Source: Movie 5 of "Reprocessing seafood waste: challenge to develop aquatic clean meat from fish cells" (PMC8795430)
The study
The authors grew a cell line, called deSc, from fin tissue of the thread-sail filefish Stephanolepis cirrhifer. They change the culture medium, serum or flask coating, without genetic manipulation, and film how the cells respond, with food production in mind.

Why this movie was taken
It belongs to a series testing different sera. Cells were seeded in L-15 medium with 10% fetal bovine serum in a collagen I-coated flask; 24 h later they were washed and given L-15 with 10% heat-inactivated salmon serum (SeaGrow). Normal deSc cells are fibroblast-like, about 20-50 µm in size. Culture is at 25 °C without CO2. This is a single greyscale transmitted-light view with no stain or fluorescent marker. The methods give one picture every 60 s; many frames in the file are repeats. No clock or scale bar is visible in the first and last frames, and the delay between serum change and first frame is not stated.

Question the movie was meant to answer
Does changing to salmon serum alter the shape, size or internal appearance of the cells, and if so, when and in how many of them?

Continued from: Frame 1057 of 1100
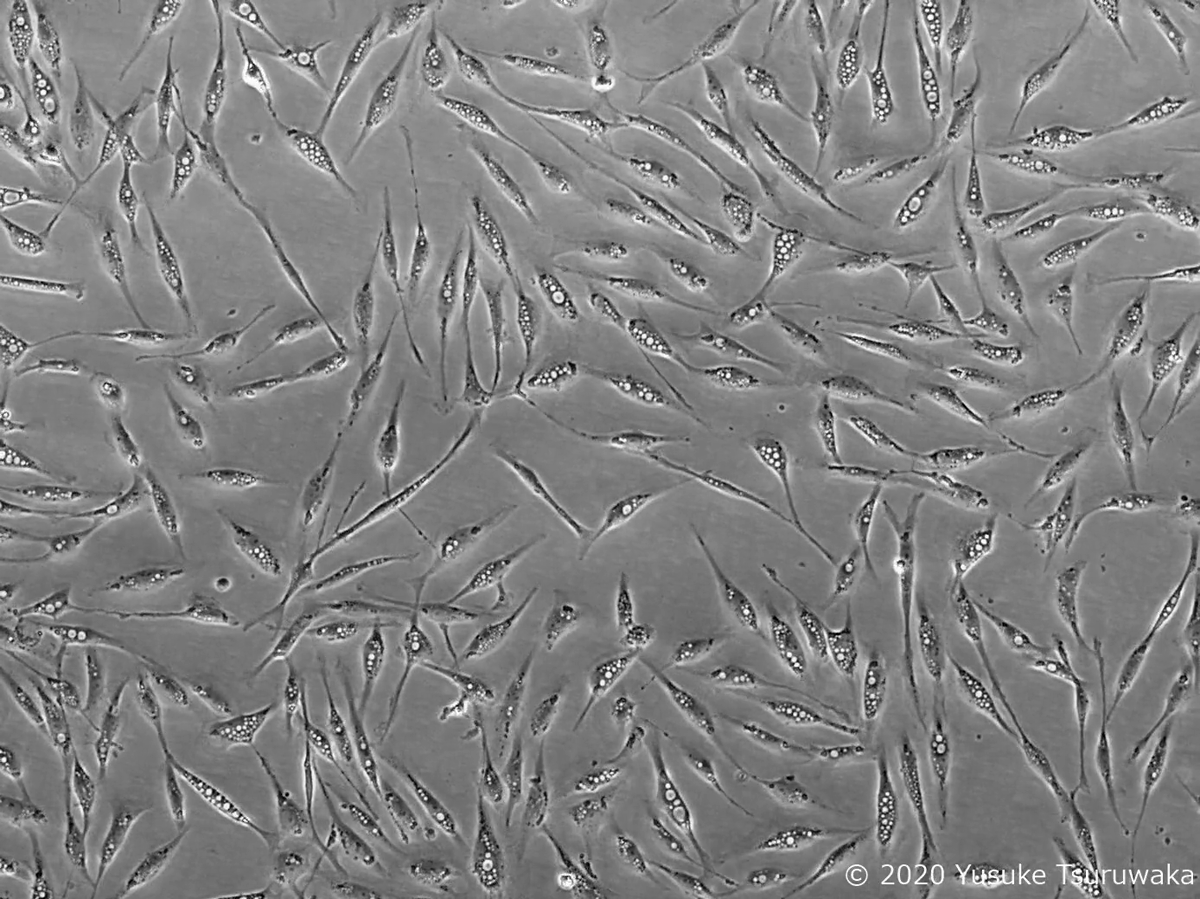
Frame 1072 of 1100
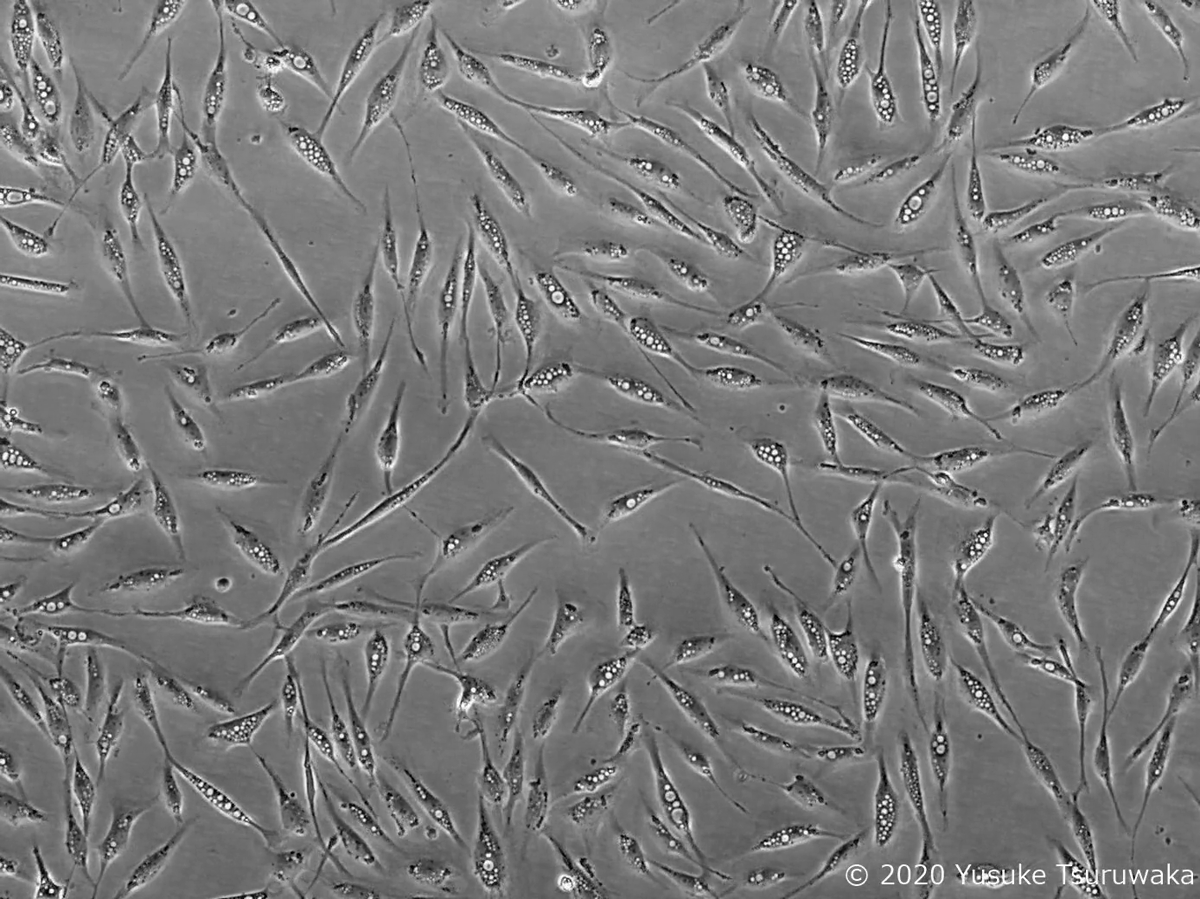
The spindle that was contracting near the upper left now divides, which supports mitotic entry over a passing contraction. It stays bright and elongated at first, then turns lumpy and separates into two small bodies that are already losing their halos. The lower one clearly carries vesicles, and the upper one lies against the branched neighbour. Its anchored ends probably kept it from rounding fully. Contraction, separation and early flattening take about 20 frames across this and the previous interval, or 10 to 20 minutes at 60 s per picture.

Below the centre, a ragged bright fragment beside a branched cell is drawn closer to the cell body. The cell may be pulling in or engulfing debris, but retraction of its own process could look the same. At upper centre, the shrunken bright cell that never spread shifts into a crescent against the end of its neighbour; simple contact or crawling by the neighbour would explain this without engulfment.

Elsewhere the spindles only shift their tips, and the large vesicles show no clear change as the illumination dims.

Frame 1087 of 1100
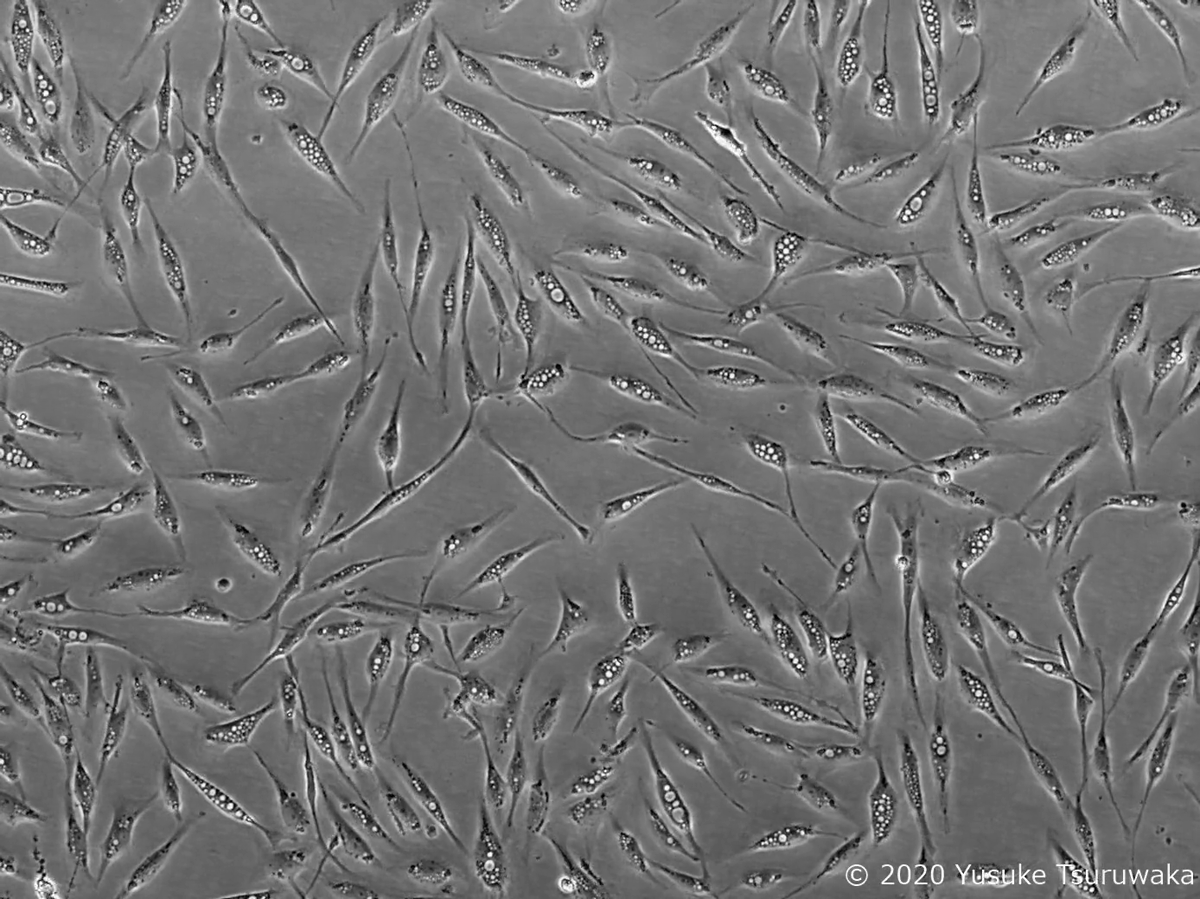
The deSc layer continues its scattered turnover, and one more cell probably begins mitosis. A slender spindle at upper centre-right, lying flat among parallel neighbours, brightens along its length and then draws into a thick, bright, angular body that keeps a long tapering process. Actomyosin tension and adhesion loss probably cause this. It has neither rounded nor split, so passing contraction remains possible. Its neighbours hold their shape, as in the other single-cell events.

The daughters near the upper left settle further: the lower one becomes a smooth, low, vesicle-filled oval and the upper one thins alongside its branched neighbour. Below the centre, the ragged bright material fades into the branched cell, which fits flattening of its own processes at least as well as the engulfment I suggested. At the lower left edge, a bright cell turns beaded and lumpy; division and blebbing death both fit.

Other spindles keep their large vesicles without clear change over roughly 7 to 15 minutes at 60 s per picture.

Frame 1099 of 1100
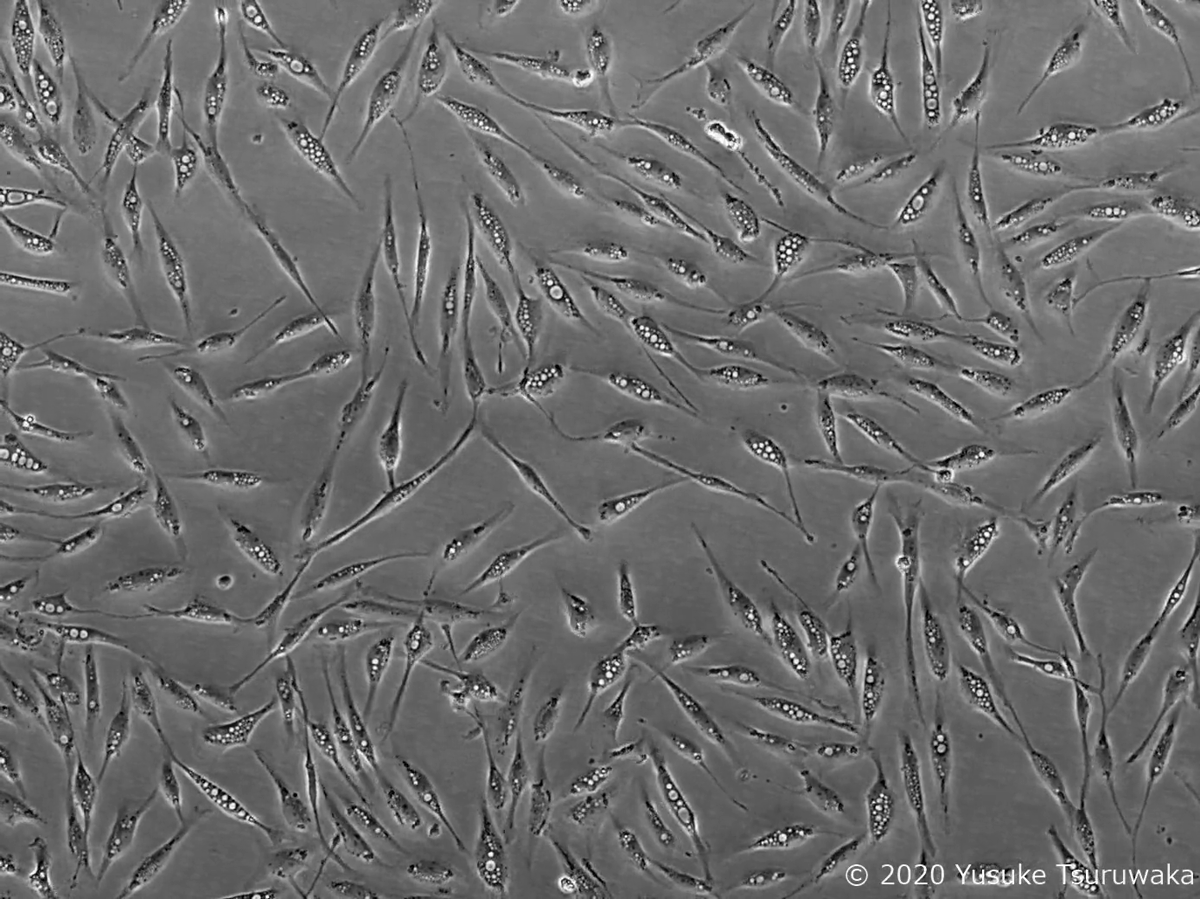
The deSc cell contracting at upper centre-right now divides, so mitotic entry was the right reading. It pulls into a compact, bright body, leaving beaded strands, probably retraction fibres still on the collagen, along its old axis. It then lengthens and pinches into two still-joined lobes, consistent with an actomyosin ring closing at cytokinesis. This takes about 12 frames, or 6 to 12 minutes at 60 s per picture.

The beaded cell at the lower left edge flattens into a small angular cell, which argues against the blebbing death I considered. Below the centre, a three-armed cell draws in its processes and becomes compact without brightening, probably through adhesion release rather than mitosis.

By the end, most cells remain slender and fibroblastic, with large perinuclear vesicles that show no clear change in this last, dimmer stretch. Across the movie, the widespread response is therefore gradual vesicle loading, compatible with repeated division; its lipid identity and dependence on salmon serum remain untested here.

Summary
DeSc cells are adherent crawlers: actin assembly extends their tips, actomyosin tension and adhesion release withdraw their tails, and serum supplies growth signals and lipids. At least every second frame is a new picture, so at 60 s per picture the movie covers about 9 to 18 hours, not six. Dividing cells usually go from contraction to two bodies in about 12 to 30 frames, so the divisions are not implausibly fast.

Early on (frames 1-163), flattened, branched cells became slimmer, with concave edges, while crawling continued without a shared direction. Division was followed clearly from about frame 250, became frequent by 466 and peaked around 787-868. Cells typically rounded, split and respread as spindles, and the layer became visibly more crowded.

Bright perinuclear vesicles first appeared in a few cells by frame 328, were common by 466-583 and widespread by 694. Their number per cell area kept rising afterwards, by roughly 60% between frames 694 and 1007, so loading had not reached a plateau. After about frame 1030 the illumination dims, and further change cannot be judged.

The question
The movie answers partly: it shows the changes clearly but cannot by itself assign them to salmon serum, because it has no bovine-serum or wash-only arm and the delay before filming is unknown. The paper's proliferation movie helps: there, deSc cells grow to near-confluence without visible bright perinuclear vesicles of this kind, so crowding alone does not produce them. Its caption does not state the serum, so it is not a matched control.

In shape, most cells stayed fibroblastic but lost broad margins and became narrower spindles (frames 1 to 163). In size, many became shorter during division waves (868), and some lengthened again (1006); no measurement separates halving at division from lasting shrinkage. Internally, most cells went from small dark granules (1, 163) to many bright, round vesicles (694, 1042, 1099). This is the strongest change. The authors title the movie differentiation to adipocytes, and a review cites filefish fin cells as giving adipocytes [PMC9931865]. Lipid droplets fit that, but without a stain or marker, vacuoles or swollen endosomes remain possible, and lipid loading alone would not prove a change of cell type.

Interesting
1. Vesicle-filled cells divide, and both daughters can carry vesicles (787, 868). Loading therefore seems compatible with proliferation; I am confident of this, but not of what the vesicles contain. BODIPY, LysoTracker and labelled dextran could identify them, lipid-depleted salmon serum could test their source, and tracking could show whether sisters share them equally.

2. Some dividing cells keep attached processes or beaded strands, and daughters often respread along the mother's axis (466, 694, 1099). Retained adhesions may preserve polarity and help align the layer. The geometry is well supported in several cells, the mechanism only moderately. Imaging actin and integrins, then cutting strands by laser or using micropatterned collagen, would test it.

3. Divisions cluster in waves, yet neighbours usually divide at different times (787-868, 1042). The serum change may have released cells from a partial cell-cycle pause, or waves may be chance. My confidence is low. Counting mitoses with matched controls, an EdU pulse and verified timestamps would test this.

